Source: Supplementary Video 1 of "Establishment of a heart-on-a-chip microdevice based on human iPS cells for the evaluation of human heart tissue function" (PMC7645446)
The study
The authors grow sheets of human iPSC-derived heart cells (cardiomyocytes, vascular endothelial cells and mural cells), thicken them by rocking culture, and place them on a transparent PDMS microfluidic chip intended to report tissue function.

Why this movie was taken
It is part of the basic description of the device. The fibronectin-coated chip has a microchannel (about 200 µm wide and deep), a 3 mm chamber, a 100 µm thick diaphragm and a push bar made of stacked 2 and 4 mm cylinders. A microtissue was laid on it by hand, left 2 h without medium, then given medium; observation was on the following day. Single-panel macroscopic view, no fluorescent marker: the pale rounded sheet is the microtissue, the dark surround is the chip. No electrical stimulation or drug is mentioned for this movie. Which of the two iPSC lines was used, the frame interval and the scale are not stated; no clock or scale bar is printed.

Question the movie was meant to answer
What does the microtissue do on the chip the day after mounting, and how does it sit on the device?

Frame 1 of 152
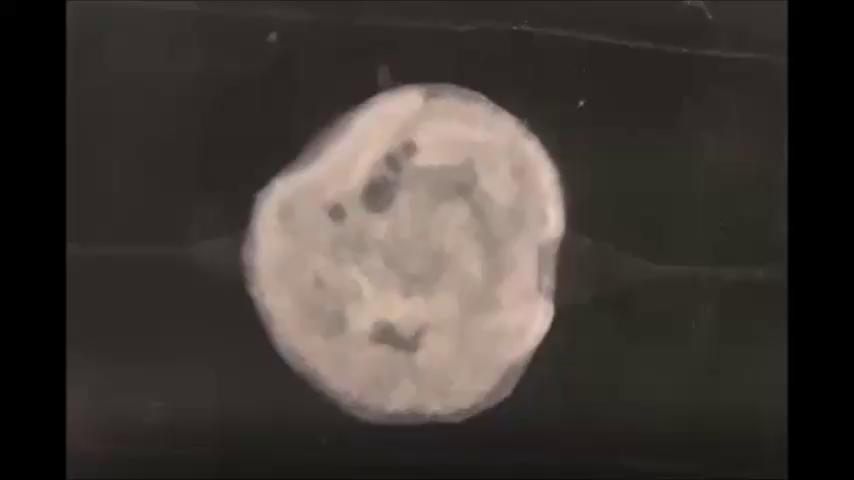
This microtissue is a sheet of human iPSC-derived cardiomyocytes mixed with endothelial and mural cells, laid on a fibronectin-coated elastic chip. In such preparations, immature cardiomyocytes commonly depolarise spontaneously. Gap junctions spread the action potential, calcium entry triggers further release from the sarcoplasmic reticulum, and sarcomeres shorten. Mural and endothelial cells probably contribute matrix and paracrine support. Integrins binding fibronectin should couple that shortening to the push bar and diaphragm, so that a beat would deform the chamber and shift fluid in the microchannel. The movie asks whether the tissue, unpaced and one day after mounting, stays on the device and beats as a unit.

Here the tissue has remained one cohesive, rounded sheet. It lies between the faint channel lines that widen toward it from either side, so it probably covers the chamber. Its denser, paler rim, with a fold-like band along one margin and a notch in another, suggests that the edge has rolled or compacted under its own tension. The interior is patchy: dark spots near the fold and an irregular one across the sheet are probably thin areas or holes, though trapped bubbles are possible. A single frame cannot show whether the tissue is contracted or relaxed, or how firmly it adheres.

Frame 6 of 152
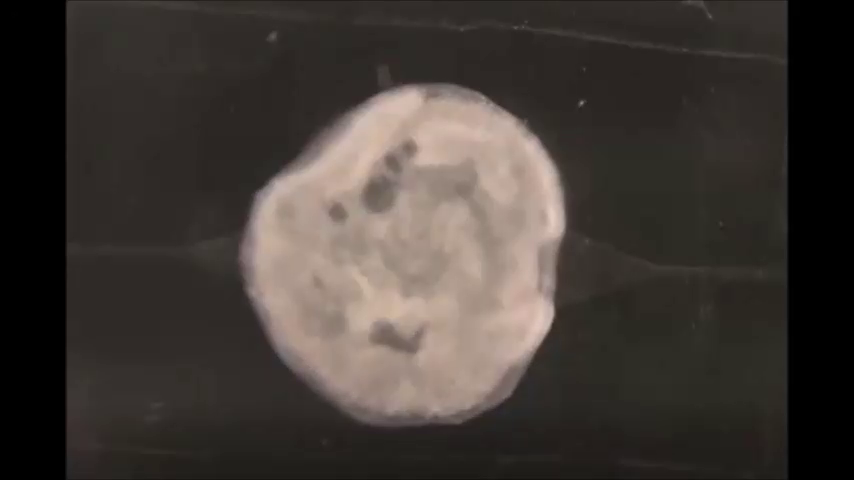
The cardiomyocytes may be starting a contraction. The sheet lies still over the first frames. Then its free margin next to one channel mouth and along the adjoining lower rim steps outward by about 0.6 percent of the tissue's width, while the chip lines stay put. The irregular dark patch shifts slightly toward the lower rim with it, so part of the sheet moves and not only its edge. The folded margin and the rim between fold and notch have not followed.

A quick step out of stillness fits the onset of active force better than a slow recoil. If so, calcium release has let cross-bridges form, and shortening elsewhere is probably flattening or tugging a more compliant edge. A relaxation that lets the edge spring back cannot be excluded from one step. The image also sharpens here, so a return inward and a repeat are needed before calling this a beat. Without a known frame interval, the speed in real time is unknown.

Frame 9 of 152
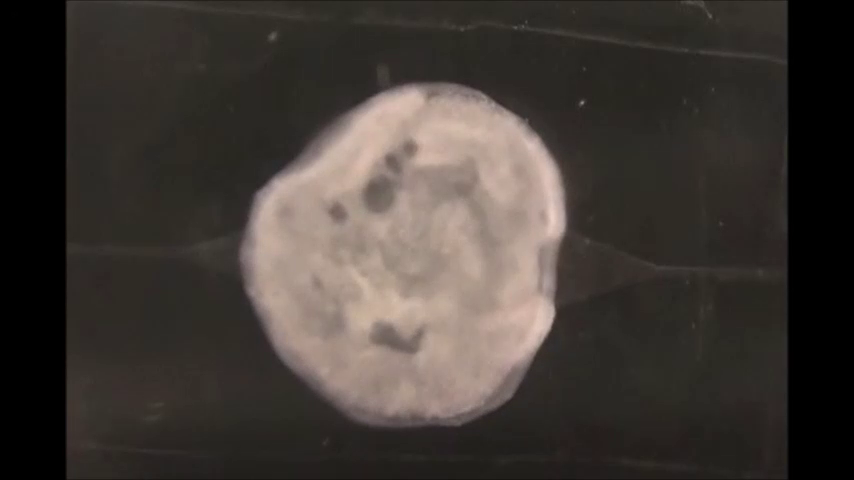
The excursion is still spreading, so the microtissue has probably just reached the peak of a contraction. The margin beside the channel mouth has nearly stopped, but the lower rim goes on outward, and the rim on both sides of the notch now steps out too, including the far stretch between fold and notch. The sheet's outline grows by roughly another one percent in area, while the fold and the chip lines hold.

Movement of opposite margins away from each other shows that the sheet as a whole is changing shape, rather than sliding to one side. Active cardiomyocytes may be flattening a sheet whose edges droop or curl at rest, so that its projected outline widens. That is a guess, since the view is from one side only. The far rim's later start could come from the action potential reaching it later, or from a stiffer part of the tissue taking up the load more slowly. The image is still sharpening here, so repetition is needed.

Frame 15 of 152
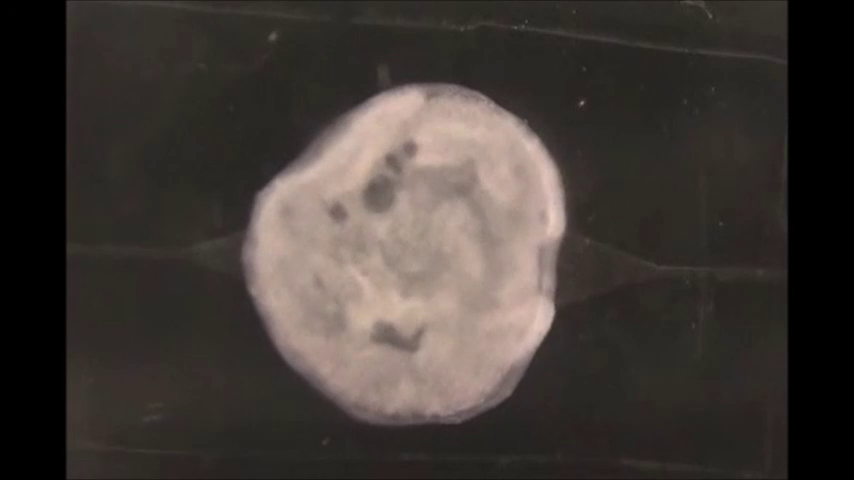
The microtissue is probably relaxing. The margin beside the channel mouth eases back inward by about 0.6 percent of the sheet's width in two or three small steps, the lower rim comes in with it, and the irregular dark patch slips back from the lower rim. The far rim between fold and notch retreats as well, slightly later. The sheet's outline loses nearly all the area it had just gained, while the chip lines do not move.

This is the return stroke a beat requires. Falling cytosolic calcium would let troponin shut off the thin filaments, cross-bridges would detach, and the strained matrix and PDMS would restore the sheet's shape. The outward step took one or two distinct pictures and the return takes longer, as expected of active force followed by passive recoil. One cycle does not establish a rhythm, and neither diaphragm deflection nor fluid movement is visible.

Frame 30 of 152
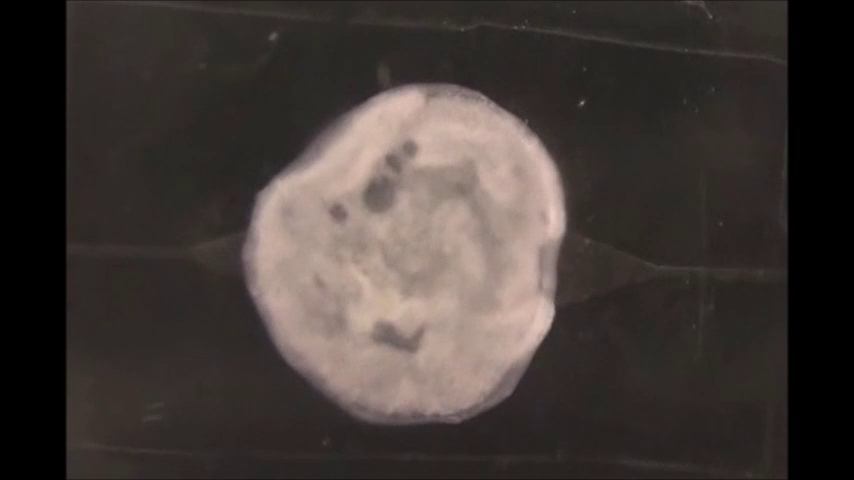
The sheet holds still through almost the whole interval, so the cardiomyocytes are probably electrically and mechanically quiet, with low cytosolic calcium and passive matrix tension setting the shape. The far rim between fold and notch finishes the last trace of its return at the start. After that the margin beside the channel mouth, the dark patches and the notch keep their places to within a small fraction of the earlier excursion.

This supports the inward position as the resting one and the outward excursion as the brief, active event. A slow, sustained contraction would look similar in a single interval, but it would have to be held far longer than the excursion lasted. The frame interval is unknown.

The sheet clearly stays on the chip without drifting or curling further, as expected if it adheres through the fibronectin coating. One excursion followed by one rest is not yet a rhythm.

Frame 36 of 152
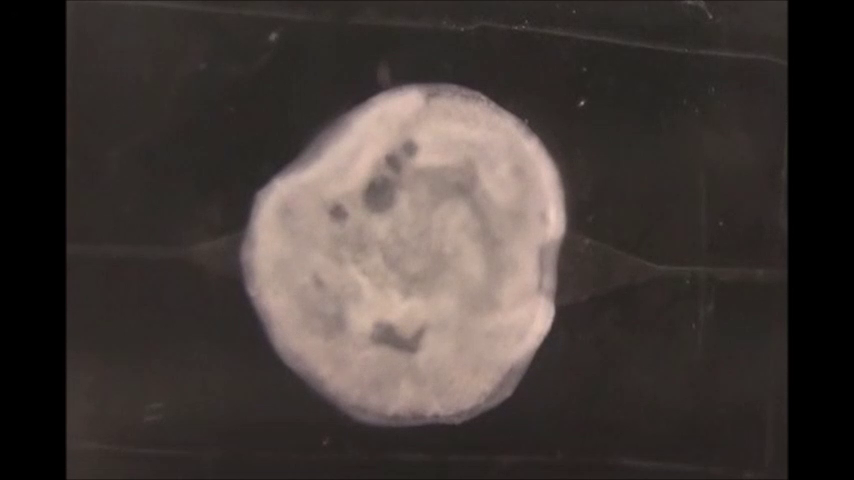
The free margin has moved outward again, so the microtissue is repeating the same movement, which makes spontaneous beating the likely explanation. After staying still through most of the interval, the edge beside the channel mouth and along the lower rim steps out by about half a percent of the tissue's width. The irregular dark patch follows slightly toward that edge, while the fold, the far rim beyond it, the notch and the chip lines hold.

Direction, place and size match the first outward step, about 30 frames earlier. The step is many times larger than the jitter of the resting edge, so compression noise alone is an unlikely cause. Synchronised calcium release may be shortening cardiomyocytes elsewhere and tugging or flattening this more compliant side, or the contracting sheet may be tilting the push bar; the frames cannot separate these yet. A return and further repeats are still needed.

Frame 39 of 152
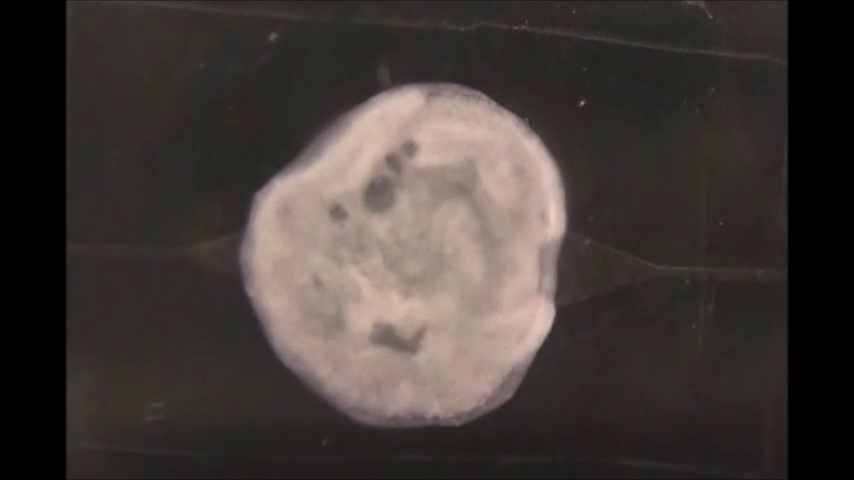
The contraction is still building and reaches its peak here. The margin beside the channel mouth and the lower rim move out by roughly another third of a percent of the sheet's width, and the rim on both sides of the notch now joins them, with the stretch between fold and notch only beginning to move. The irregular dark patch shifts farther toward the lower rim. The sheet's outline is now about two percent larger in area than at rest, while the fold and the chip lines hold.

The first excursion spread in the same order, from the margin at one channel mouth to the far rim. In human cardiomyocytes the L-type calcium current of the long action potential plateau sustains calcium release, so force would go on rising as more cross-bridges attach. Opposite margins moving apart argue against a simple tilt or slide of the sheet. A widening outline is odd for shortening tissue; flattening of drooping edges is one possible reason, but it is a guess.

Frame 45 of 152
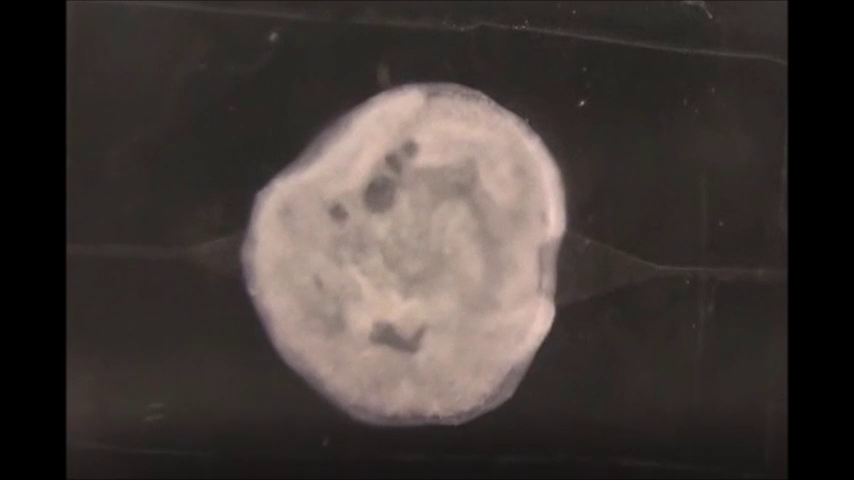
The microtissue is relaxing on one side while the other is still near its peak. The margin beside the channel mouth and the lower rim hold almost still for one picture, then ease inward by about half a percent of the sheet's width, and the irregular dark patch slips back with them. The far rim between fold and notch goes on outward a little longer and has hardly begun to return. The fold, the notch and the chip lines stay put.

The cardiomyocytes are probably returning calcium to the sarcoplasmic reticulum through SERCA and exporting some by sodium-calcium exchange. Cross-bridges would then detach, letting elastic matrix and PDMS restore the sheet's shape.

The far side is late both in moving out and in coming back. Later excitation there would do this, but so would a slower mechanical response of a thicker or better-held rim. The sequence of step, short peak and return now repeats the first cycle, which favours spontaneous beating.

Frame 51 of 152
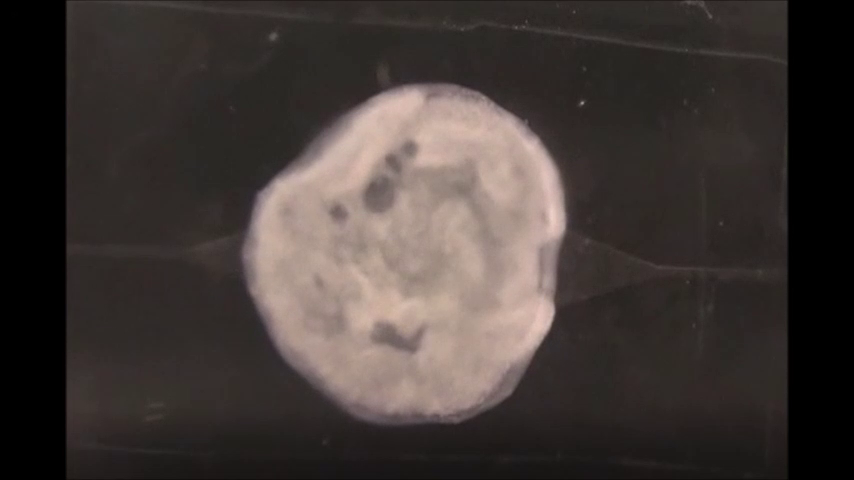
The microtissue finishes easing back to its resting shape. The margin beside the channel mouth and the lower rim come in together by a last 0.3 percent or so of the sheet's width. The far rim between fold and notch, which peaked late, now retreats by slightly more. The irregular dark patch settles back, and the fold, the notch and the chip lines hold. The sheet's outline is again at its resting area.

The edge recovers gradually rather than snapping back, which fits force falling as calcium is cleared and cross-bridges let go, with matrix and PDMS supplying the recoil. The far rim's lag means that the sheet does not relax everywhere at once. Whether this reflects the order of excitation or uneven stiffness and adhesion cannot be told from the outline.

The outward position has now been followed by return twice, which supports spontaneous beating. A quiet interval and a third excursion are the next test.

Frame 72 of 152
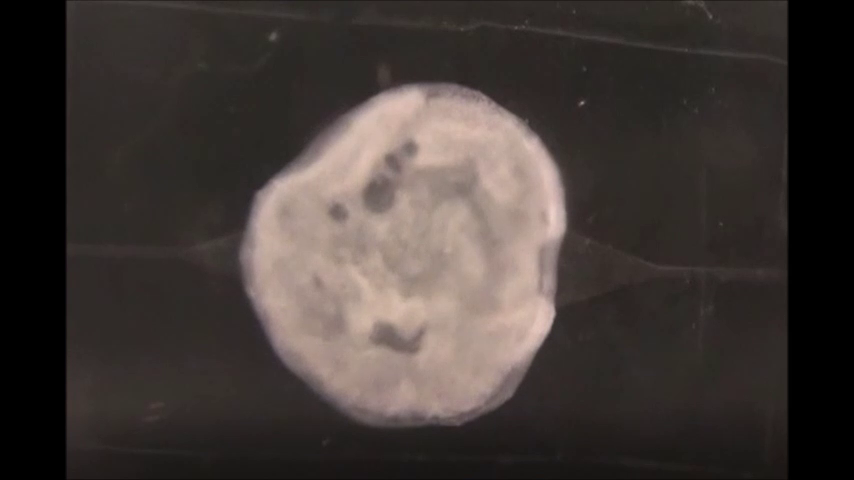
The microtissue has fired a third beat after a long rest, so spontaneous, regular contraction is now the best reading. The sheet holds its resting outline until the last few frames. Then the margin beside the channel mouth leads, the lower rim follows, and together they move outward by about 0.9 percent of the sheet's width in two steps. The irregular dark patch shifts toward the lower rim, and the far rim between fold and notch is just starting to move out, while the fold and chip lines stay put.

A quick outward step followed by slower easing, as in both earlier cycles, suits active force and then passive recoil. Immature iPSC-derived cardiomyocytes commonly pace themselves: weak inward-rectifier potassium current leaves the membrane depolarised and free to drift to threshold [PMC6990378], pacemaker current and calcium release add to the drift, and gap junctions recruit the rest.

The onsets are about 30 to 33 frames apart. The movement far exceeds the jitter of the resting edge, so a compression refresh is an unlikely cause. How contraction widens the outline remains unresolved, and no diaphragm or fluid movement is visible.

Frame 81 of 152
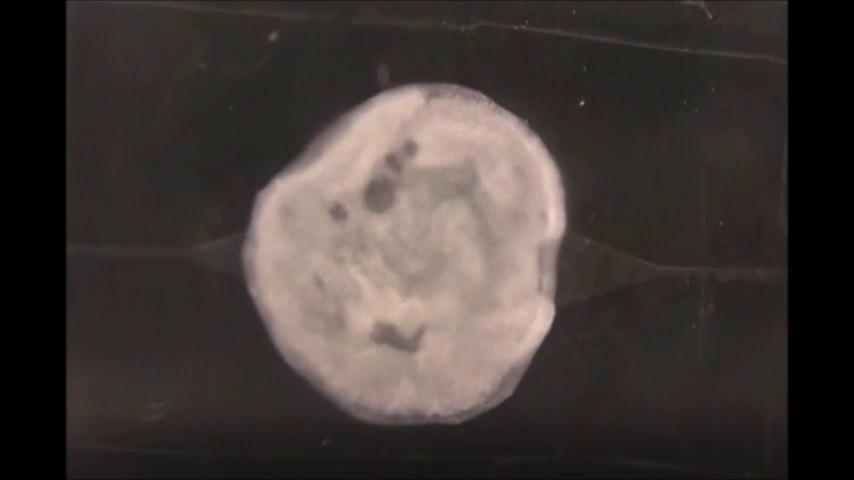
The microtissue passes its third peak and relaxes. Its margin beside the channel mouth holds the outer position briefly, then eases inward in small steps, by nearly 0.8 percent of the sheet's width in all. The lower rim retreats somewhat less, and the irregular dark patch slips back with it. The far rim between fold and notch is out of step: it reaches its own peak while the near margin is already returning, and is only halfway back at the end. The fold and chip lines stay put.

All three excursions now share a quick outward step, a short hold and a gradual inward return, and all three reach the far rim late. This strengthens the case for spontaneous twitching. Falling cytosolic calcium is probably letting troponin shut off the thin filaments, so force decays and the strained matrix and PDMS restore the sheet's shape. The fold and the notch may be better held or stiffer than the rest of the rim; that is a guess.

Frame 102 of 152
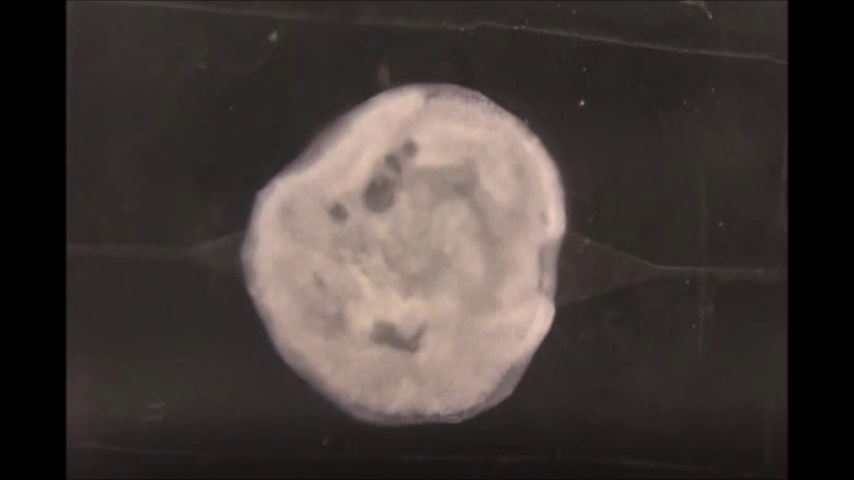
The microtissue finishes relaxing, rests, and by the end has most likely begun its fourth beat. The last trace of the third excursion disappears early, and the far rim between fold and notch is the last part to settle. A long stillness follows. In the final picture the margin beside the channel mouth and the adjoining rim have moved outward again by about 0.3 percent of the sheet's width, small but well above the jitter of the resting edge. The far rim, the fold and the chip lines have not moved.

This is the third long pause in the inward position, so that outline is most likely the relaxed one. During it cytosolic calcium is probably low and the thin filaments switched off, while pacemaking cells drift back toward threshold. The new movement comes about 33 frames after the third onset and starts at the same margin as before. The unchanged resting outline shows no lasting slip or curling after the earlier excursions.

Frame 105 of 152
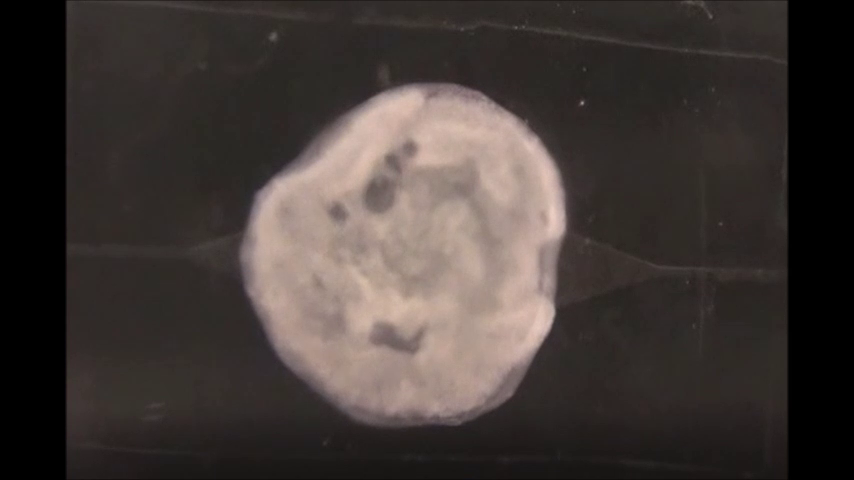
The fourth beat is now well under way, on time for a self-paced rhythm. The margin beside the channel mouth and the lower rim move farther outward by about half a percent of the sheet's width, close to their peak. The irregular dark patch shifts with them, the rim below the notch comes out, and the far rim between fold and notch just begins to move, while the fold and chip lines stay put.

This beat began about 33 frames after the third, matching the previous spacing. Pacemaking cells have probably reached threshold, with gap junctions recruiting the rest and calcium release switching on the cross-bridges. The same margin leads each time and the same rim follows, which suggests a fixed pattern set by where excitation starts, or by thickness, adhesion or push-bar contact. A return should follow. Diaphragm and fluid movement remain unseen.

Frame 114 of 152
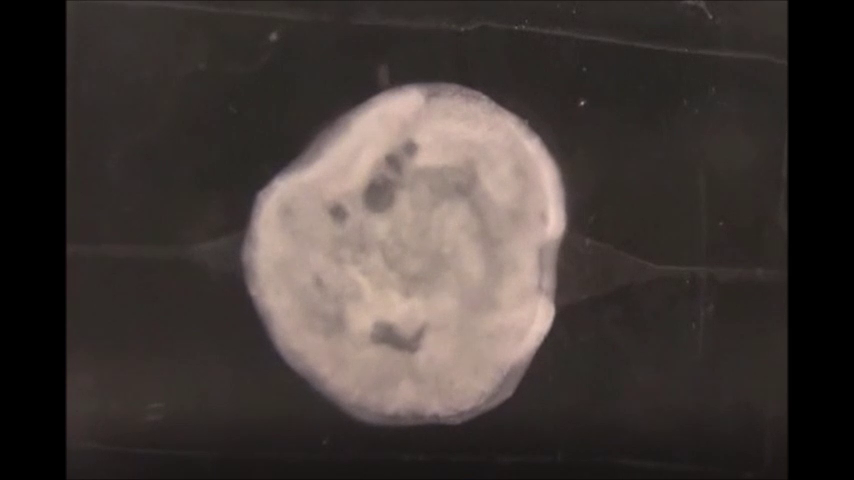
The microtissue passes its fourth peak and relaxes, supplying the return I was waiting for. The margin beside the channel mouth stays near its outer position for about the first third of the interval, then eases inward by about 0.75 percent of the sheet's width, and the lower rim comes in by somewhat less. The irregular dark patch slips back from the lower rim. The far rim between fold and notch moves out to its own peak during this time and is only partly back at the end, while the fold and chip lines stay put.

The brief hold before the return matches the earlier cycles and fits force outlasting the electrical trigger, with calcium clearance then letting cross-bridges detach and the matrix and PDMS recoil. Four outward-and-back excursions of the same edges make regular, self-paced beating the best explanation, and the repeated recovery argues against the tissue peeling off. With no visible diaphragm or fluid movement, the frames do not show how much force reaches the push bar.

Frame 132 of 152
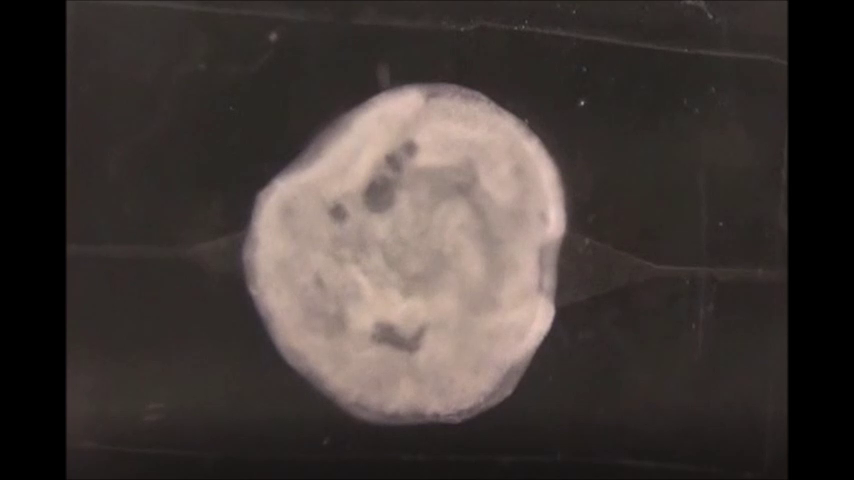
The microtissue completes its fourth relaxation and then rests between beats. In the first few frames the far rim between fold and notch makes most of its remaining return, about 0.3 percent of the sheet's width, and the margin beside the channel mouth and the lower rim settle by a trace. After that the rim, the irregular dark patch, the spots near the fold, the notch and the chip lines hold their places.

A fourth long pause at the same outline supports it as the resting shape. Cytosolic calcium is probably low and few cross-bridges attached, while the pacemaking cells drift back toward threshold. The sheet has regained its outline after each excursion, so there is no sign of lasting slip on the chip, although its adhesion strength is not measured here.

Counting from the fourth onset, the earlier spacing puts a fifth beat within the next several frames, so this stillness does not contradict a regular rhythm.

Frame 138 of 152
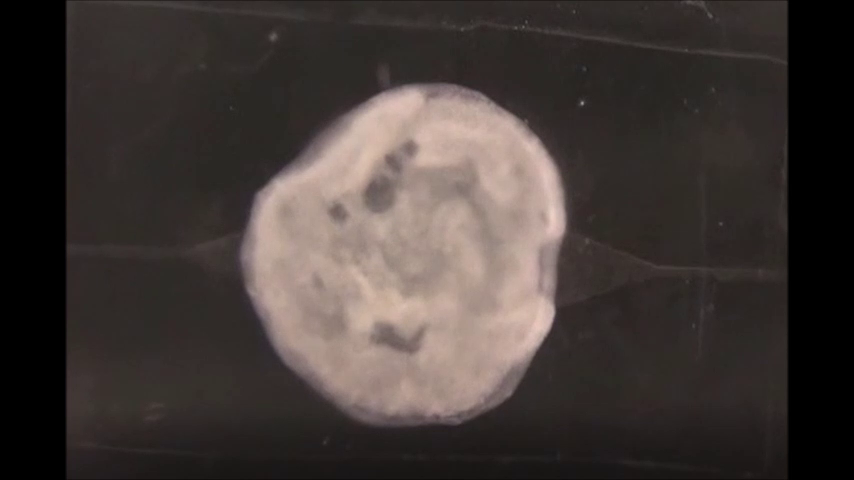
The microtissue has fired its fifth beat, again on time. The sheet holds its resting outline at first, the margin beside the channel mouth edges out by a trace, and then it and the lower rim step outward by more than half a percent of the sheet's width. The irregular dark patch moves slightly toward the lower rim and the rim below the notch starts out, while the far rim between fold and notch, the fold and the chip lines still hold.

This onset falls about 33 to 34 frames after the fourth, as did the two before it; only the first interval looks a little shorter, and the image was still sharpening then. A strict 30-frame compression cycle would by now have run well ahead of the beats.

Such steadiness in an unpaced sheet suggests one dominant pacemaking region, with gap junctions recruiting the rest before calcium release engages the cross-bridges. Movement has begun at the same margin each time, but mechanical order alone does not locate the pacemaker. Why contraction widens the outline, and whether it bends the diaphragm, also remain unseen.

